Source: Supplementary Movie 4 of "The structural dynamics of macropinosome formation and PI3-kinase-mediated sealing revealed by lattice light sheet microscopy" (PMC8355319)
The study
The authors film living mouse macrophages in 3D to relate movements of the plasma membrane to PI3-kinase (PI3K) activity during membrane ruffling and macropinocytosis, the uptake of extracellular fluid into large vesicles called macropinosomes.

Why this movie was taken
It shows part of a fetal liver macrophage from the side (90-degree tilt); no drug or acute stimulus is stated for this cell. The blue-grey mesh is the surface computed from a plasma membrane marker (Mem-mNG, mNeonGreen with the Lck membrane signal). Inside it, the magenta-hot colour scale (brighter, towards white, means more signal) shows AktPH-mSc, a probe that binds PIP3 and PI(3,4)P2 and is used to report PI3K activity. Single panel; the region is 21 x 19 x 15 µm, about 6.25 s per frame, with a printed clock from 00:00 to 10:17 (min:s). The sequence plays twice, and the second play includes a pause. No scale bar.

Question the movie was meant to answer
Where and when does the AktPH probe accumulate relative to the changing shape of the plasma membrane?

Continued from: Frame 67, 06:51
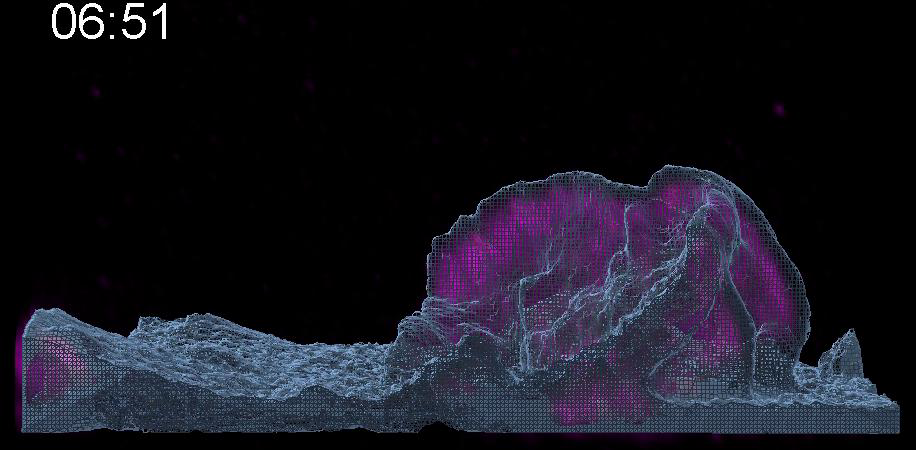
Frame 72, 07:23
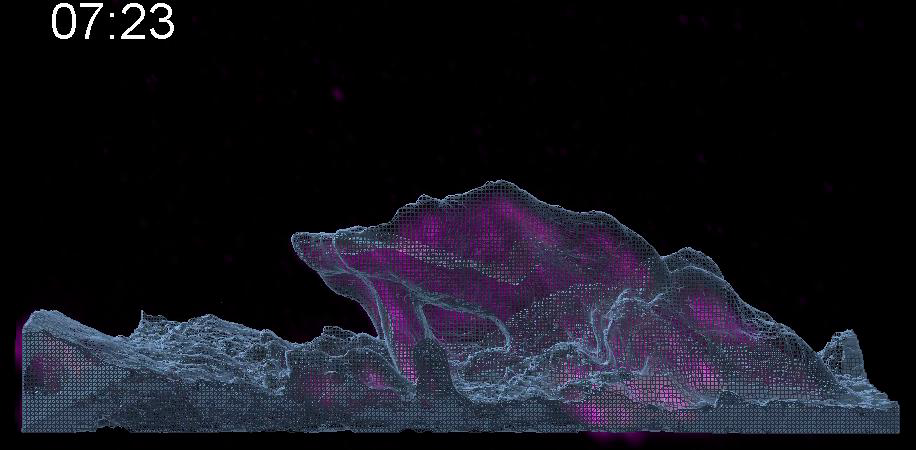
The macrophage bends its giant wall over into a canopy while the outer half collapses, and small macropinosomes form at the wall's foot. Until 07:10 the wall spreads both ways, reaching the outer margin and advancing toward the cut edge. That inner side then keeps going, moving about 3 µm in total and curling into an overhanging shelf by 07:16, with strut-like folds running down to the cell surface and an open hollow beneath. Branched actin probably drives the spread, and the struts may hold actin bundles. AktPH fills wall and shelf as they curve, while the hollow is still open.

At the trough base, AktPH intensifies from 07:04 to a compact, roughly 1–1.5 µm maximum at 07:16, beneath a pocket framed by two ribs. In the companion view (Supplementary Movie 3) the irregular signal resolves from 07:04 into several round bodies, at least one a clear ring about 1.5 to 2 µm across at 07:16. The authors read 07:16 there as recruitment after closure. The base signal is therefore more likely on newly sealed macropinosomes than on an open cup. By 07:23 the ribs have crumpled, the outer wall has dropped about 2 µm and the patch is dimmer and broader.

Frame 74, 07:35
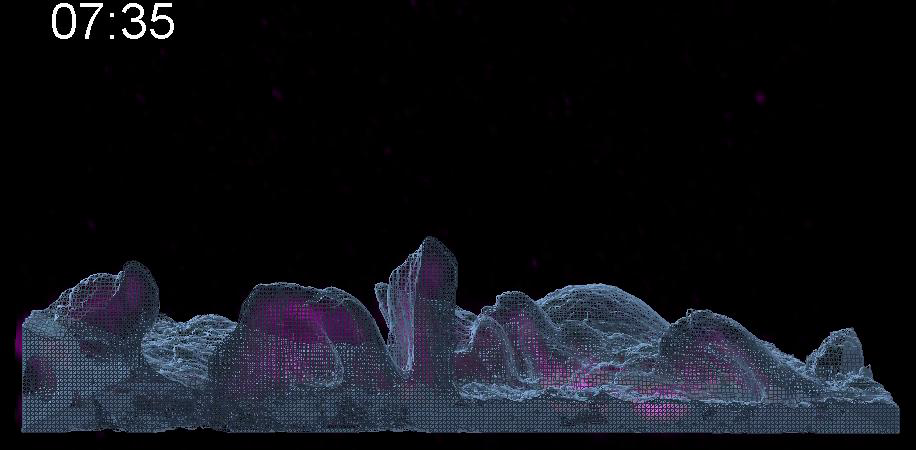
The macrophage brings down its giant canopy and moves protrusion toward the cut edge. The crest sinks by less than 1 µm until 07:29, then the canopy gives way within one frame, leaving separate folds. Such abruptness suggests lost actin support. The low, probe-poor dome uncovered behind it is not a remnant of the canopy: the companion view (Supplementary Movie 3) shows it lying over the large vesicle fused from earlier macropinosomes. No comparably large vesicle appears where the hollow was, so most of that fluid probably escaped, but small AktPH-rich round bodies remain at the canopy's foot.

These match the trough-base patch, which shrinks to about 1 µm yet outlasts its walls. Its signal now sits on internalised membrane, although neighbouring bodies already differ in how much AktPH they carry.

In front, a stub extends into a pillar, rising about 2.5 µm in 12 seconds, as actin-driven growth could. It starts nearly free of AktPH and gains only moderate signal. The lobe at the cut edge also begins probe-poor and fills later, whereas the broad fold between them already held AktPH patches before rising. Lipid signal therefore does not keep a fixed order with protrusion.

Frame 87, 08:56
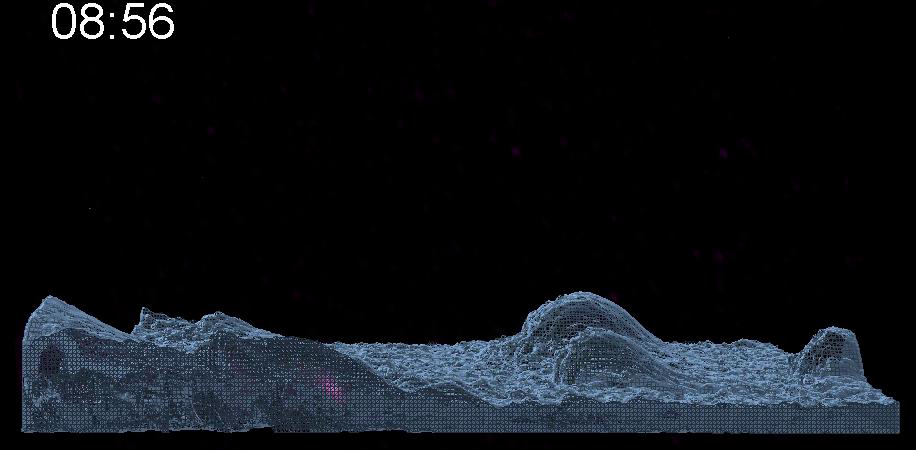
The macrophage builds a cup-like tower of ruffles and then dismantles it almost completely. The outer folds drop by 07:48, and the pillar and broad fold become two AktPH-filled horns, joined at their base by 08:00. By 08:19 they form a mass about 6.5 µm above the surrounding surface, with curved walls around an open, roughly 2 µm bowl. Branched actin probably drives this growth. AktPH fills the wall cores and strengthens beside the bowl while it is open; the thin outer rims stay probe-poor. The cut-edge lobe expands by 08:00, then sinks.

By 08:31 only a branching sheet on a narrow stalk remains, and it is gone by 08:44, retracted or possibly partly swept outside the imaged region. AktPH forms an oblique streak at its foot by 08:25 that outlasts the tower and dims by 08:56. The companion view (Supplementary Movie 3) shows a thin line there, not a ring, so a residual fold or ventral patch fits better than a macropinosome.

The macropinosomes from the previous wave keep maturing. The companion view shows two small rings fusing by 08:00 into one about 2.5 µm across, and the last AktPH-rich one fades by 08:19. A low hump at the foot of the probe-poor dome marks them; both bulges persist because vesicles lie beneath, not because ruffling continues.

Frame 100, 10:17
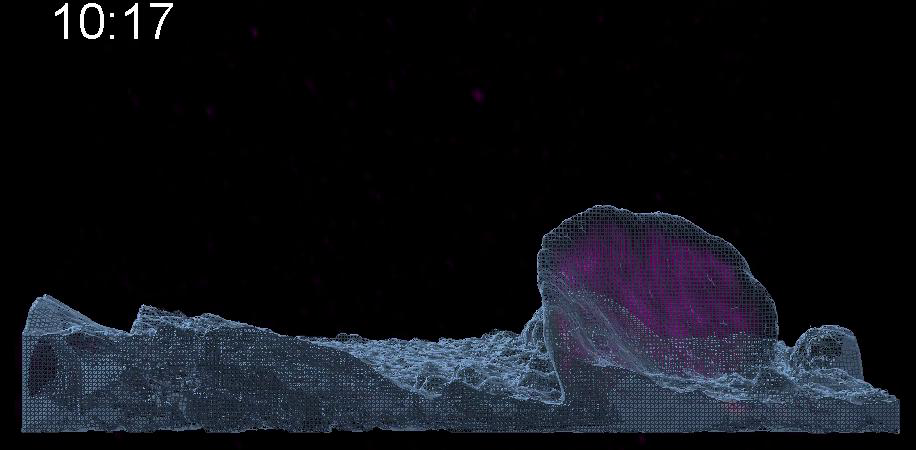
The macrophage starts a fourth ruffling wave, turning small, probe-poor folds into one large, curved sheet. The folds appear in front of the stable dome by 09:09 and broaden into a low pleated block near the margin by 09:34, with at most faint AktPH beneath. A wall stands there by 09:52 with AktPH already inside, then climbs about 2 µm by 10:05, consistent with branched actin assembly. Growth then turns sideways: the sheet widens by roughly 1 µm while its crest stops rising. AktPH fills the sheet but not its thin rim. A basal focus toward the margin peaks around 10:05 and fades by 10:17 with the wall still standing, so local lipid turnover does not require collapse; in the companion view (Supplementary Movie 3) it is a small irregular patch in the sheet's hollow, not a ring.

The old cell-body focus is gone by 09:02. A fainter, broader signal nearer the cut edge lasts until about 09:46, close to a low fold, and need not be the same structure. The dome and its smaller neighbour stay probe-poor over their vesicles.

The recording ends with the trough between the sheet and its low front lip open. Across the movie, PI3K products fill growing walls, then concentrate for tens of seconds on newly formed macropinosomes, which lose AktPH and persist; the mesh view alone does not resolve the sealing.

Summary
This macrophage ruffles repeatedly with no stated stimulus and takes up macropinosomes as it does so. Branched actin, unlabelled here, probably pushes the membrane into sheets, while PI3K makes the lipids that AktPH reports and phosphatases clear them. The opening folds crumple by 01:21, leaving a new vesicle about 2.5 µm across. A second wave starts around 02:17–02:42, builds crowded walls, and collapses first in the main mass (03:57) and then near the margin (04:28), leaving a group of macropinosomes. A tower at the cut edge rises by 05:36 and falls by 06:01, while four vesicles near the margin fuse into one. A third wave raises a broad wall (06:51) that becomes a canopy and collapses by 07:35, leaving small macropinosomes at its foot. A further tower peaks at 08:19 and is gone by 08:44; a fourth wave leaves one curved sheet at 10:17. The mesh hides vesicles, but a companion view of the same recording (Supplementary Movie 3) shows them as membrane rings: several brief 1–1.5 µm AktPH patches at ruffle bases coincide with them, and the smooth, probe-poor mounds lie over older ones.

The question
With the companion view and the authors' labels, largely yes. AktPH accumulates in two places and phases. It fills ruffle walls moderately as they grow (02:48, 06:33, 06:51), usually with protrusion, sometimes after it (pillar, 07:35). It then reaches compact maxima at ruffle bases (00:43–00:49, 03:25, 03:57, 07:16); the authors label the last three recruitment after closure, with a closure at 03:07–03:13 preceding the 03:25 signal by about 12 seconds. Rings that persist after the ruffles fall support this. The signal then fades: on the first ring it drops about threefold between 00:49 and 01:21 while the vesicle stays. In M-CSF-stimulated macrophages, PIP3 peaks about 20 seconds after ruffle closure, and the PI3K inhibitor LY294002 blocks cup closure (PMC4310286). In the paper's LY294002-treated cell (Supplementary Movie 6) sheets still fold, but AktPH stays diffuse without bright foci. The exact moment of sealing remains unresolved at 6 seconds per frame, and some signal is cut by the region's edges.

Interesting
1. New macropinosomes lose AktPH within about half a minute to a minute, then fuse: four join at about 04:59, 05:24 and 05:36, and the product rounds up by 06:33 to roughly 4.5 µm, then shrinks to about 3 µm by 09:52. The sequence is clear in the companion view; whether lipid clearance permits fusion is a guess. Test: SHIP1 or PTEN inhibition with AktPH, a Rab5 or PI3P marker and fluid-phase dextran.

2. Large sheets keep a probe-poor rim about 0.3–0.5 µm wide (06:51, 10:17). PI3K products may build up behind the growing edge. Moderately sure of the pattern, less of the cause, since the rim is near the resolution limit. Test: the AktPH/Mem-mNG ratio along sheets, with an Arp2/3 marker.

3. Waves recur every few minutes and shift between sites, suggesting an excitable actin–PI3K circuit with a local refractory period. This is tentative: one cell, partly imaged. Test: whole-cell kymographs of actin and AktPH, and local optogenetic PI3K activation at recently collapsed sites.

